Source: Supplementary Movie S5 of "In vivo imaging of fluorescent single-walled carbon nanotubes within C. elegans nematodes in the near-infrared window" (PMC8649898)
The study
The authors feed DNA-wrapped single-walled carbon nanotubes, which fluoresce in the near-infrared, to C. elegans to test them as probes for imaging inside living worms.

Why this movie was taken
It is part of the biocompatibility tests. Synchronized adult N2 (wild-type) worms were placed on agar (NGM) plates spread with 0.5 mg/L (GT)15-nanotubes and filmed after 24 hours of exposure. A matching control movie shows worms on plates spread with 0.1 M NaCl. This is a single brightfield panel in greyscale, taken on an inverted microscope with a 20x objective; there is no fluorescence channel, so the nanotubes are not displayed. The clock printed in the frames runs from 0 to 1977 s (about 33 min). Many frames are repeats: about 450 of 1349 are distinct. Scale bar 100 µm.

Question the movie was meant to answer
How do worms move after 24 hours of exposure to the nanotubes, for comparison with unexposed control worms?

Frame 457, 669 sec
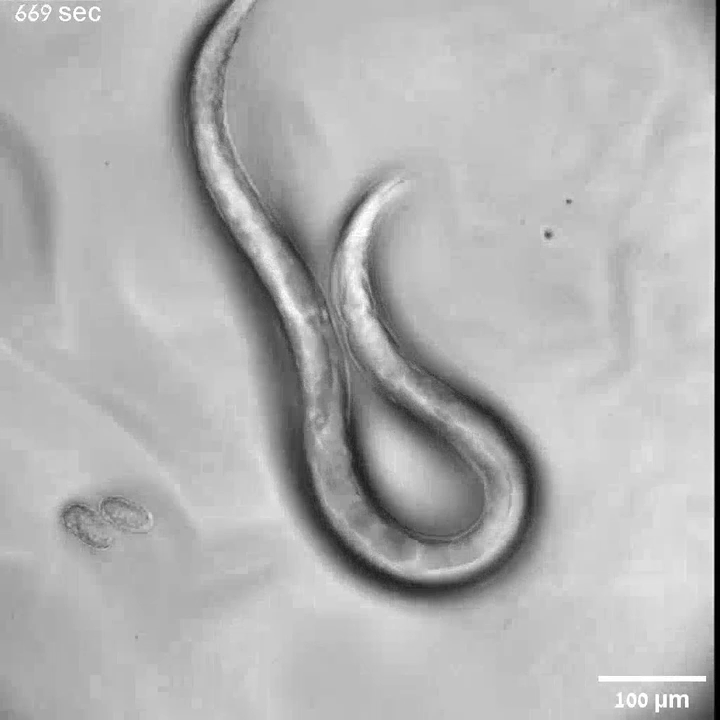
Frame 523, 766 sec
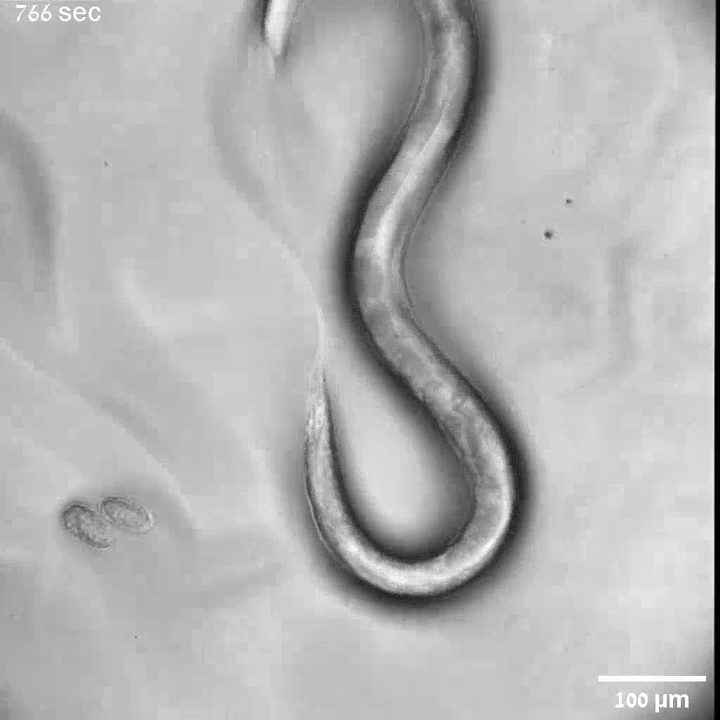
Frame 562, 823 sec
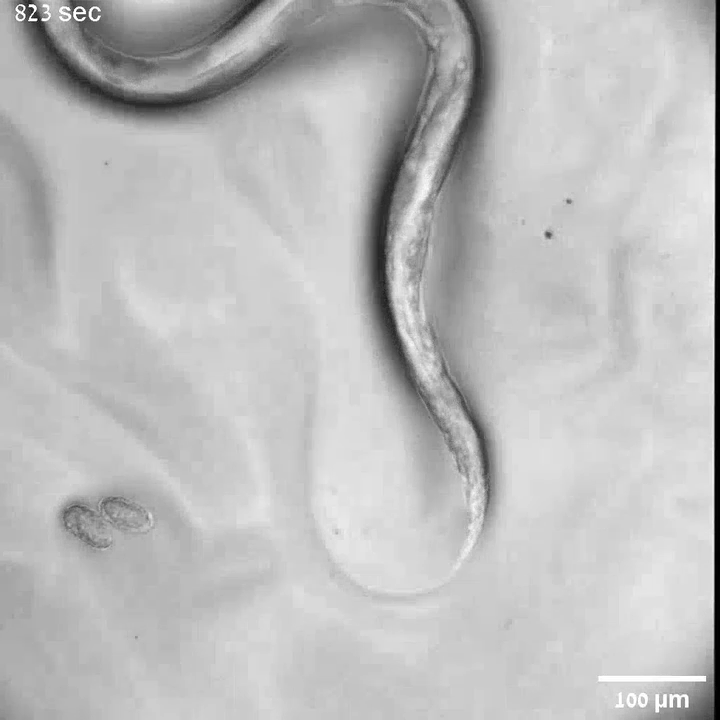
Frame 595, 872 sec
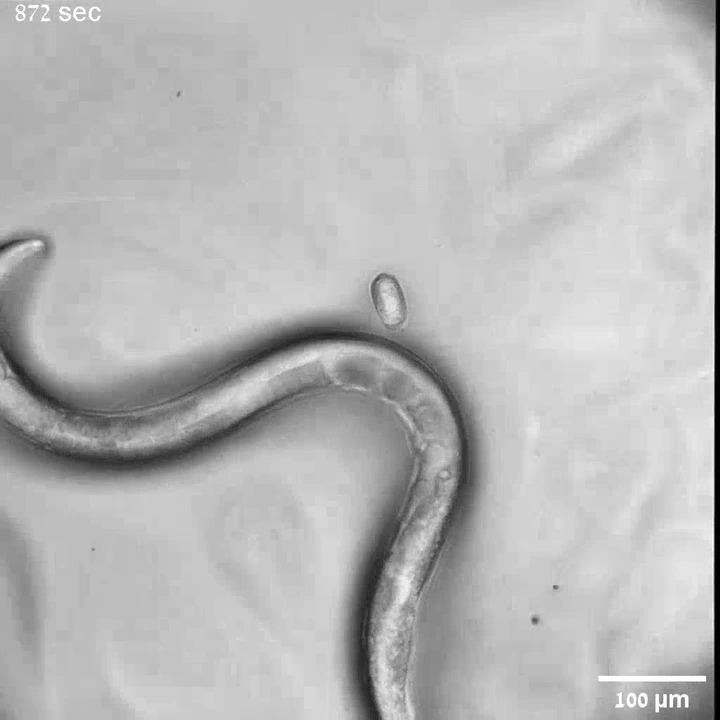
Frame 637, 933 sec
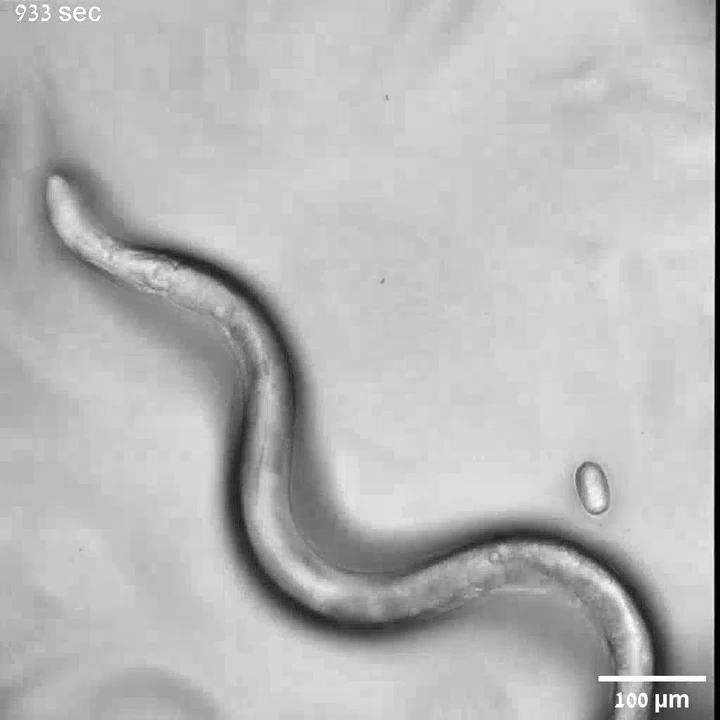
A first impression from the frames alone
The laid egg reveals the ventral side, so the deep omega turn reads as ventral and the shallower turn at 955-991 s as dorsal. The notes call ventral unidentifiable, but the egg marks the vulva. While the worm heads across the field at 1700-1753 s, the egg lies on its left as viewed. In the omega turn the worm folds toward that same side. In the shallower reversal-turn near 960 s the head hooks the other way. The boxy reproductive row also seems to lie on the egg side at about 167-281, 551, 1184-1294 and 1356 s, which argues against the worm rolling over in between. Ventral omega bending is established in other work (RIV/SMDV). Here it would mean the ventral bias of the escape turn survives the stated exposure, and it gives every bend in the movie a dorsal or ventral sign.

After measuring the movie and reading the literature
Vulva and egg show omega turn is ventral
The vulva and a nearby egg show which side of this worm is its belly: its one tight turn folds toward the belly, as worms normally do, and one later, looser turn goes toward the back.

What could not be tested comes first. Whether a ventral bias survives nanotube exposure needs many turns in many worms; S5 offers one omega turn in one worm. A general rule that deep bends are ventral and shallow ones dorsal was tested and came out against.

Crawling C. elegans lie on one side, and the vulva marks the ventral side (established knowledge). The first reader used an egg to find it. An egg appears against the mid-body at frame 1159, on the worm's left as viewed, but it enters at the field edge, and another egg lies on the worm's right from frame 586. The egg alone is fragile. A wall notch with flanking bright bands, which I read as the vulva, is a better marker. It is on the left at frames 424-433, at 598-658 and at 1111-1183, where the egg sits beside it. The reproductive row is on the left at 100-385 and at 535. No roll was found, though the worm is off-screen at times. Agar specks link the scenes across the stage move.

The one closed omega turn is toward that side: up to 25 per mm and 263 degrees. The one later open turn (955-991 s) is away from it: 10-11 per mm and up to 204 degrees. The signs are ventral and dorsal.

In the unexposed control S6, 4 of 4 closed loops found go to the worm's right. Laid eggs lie inside 3 of them, with the vulval notch on the inner wall where resolved; the fourth has no eggs inside. Their peak curvature, 10.8-12.3 per mm, is no sharper than the S5 dorsal turn, and an S5 ventral bend at frame 385 reaches only 9.4. Only the sign, not the depth, tells the sides apart. S3 is suggestive; S4, S7 and S8 gave no test.

This is standard behaviour. Touch-evoked omega turns were exclusively ventral in at least 250 animals (PMC3614513), and spontaneous deep turns are ventrally biased (PMC5030097). No stimulus is visible here, and the neurons are untested.

Time is a further caution: the clock gives 4.4 s per distinct frame against 0.24 s in S3, yet omega turns take about the same number of distinct frames. Dwell times should not be used.

The source paper reports similar mobility and egg counts; text, Fig. 2 and supplement give no turn direction. The observation and the anatomical signs hold; the exposure claim is untested; the biology is known.

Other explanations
1. The worm rolled between the turns. Against: notch left at 424-433 and 598-1183, row left at 100-385 and 535. Not watched while off-screen. About 3%.
2. The egg was already there or slid round the body (about 15%). For: it enters at the field edge, and another egg lies on the worm's right from frame 586. It would not change the answer, since the notch gives the same side.
3. A different worm after the stage move near 850 s. Against: matching specks. About 2%.
4. The later turn is a large forward head swing, not a reversal turn (about 25%): some backing is seen but was not measured. The dorsal sign would stand.
5. Depth difference is just worm-to-worm or turn-to-turn variation, not a dorsoventral rule: not excluded, and favoured by the control and by frame 385.
6. Nanotubes alter turn direction: no support, no statistical test possible.

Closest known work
Nearest: PMC3614513 (opened, passages): touch-evoked omega turns exclusively ventral in at least 250 animals, short reversals followed by shallow bends, vulva used to mark the ventral side. Same: ventral deep turn and signing method. Differs: touch-evoked, no nanotubes.
PMC5030097 (opened, passages): spontaneous large turns (omega, delta) ventrally biased; a few shallow dorsal reorientations in the escape assay. Same: ventral deep turn. Differs: tracked populations, no exposure.
Abstract openings only: PMC6062986, PMC7049462 and PMC9866546 (nanoparticles and locomotion).
Left as new: only the setting, one nanotube-labelled worm.

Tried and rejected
Egg alone as landmark: weak (field edge; another egg on the opposite flank at 586). Row alone: ambiguous at 586-661. Deep = ventral, shallow = dorsal as a general rule: came out against, since control ventral loops and frame 385 are as shallow as the dorsal turn. Dwell times: rejected, doubtful clock. Rates of ventral and dorsal turns against control: too few turns. S7, S8: too crowded. Not done: frame-by-frame roll check of all 450 frames.

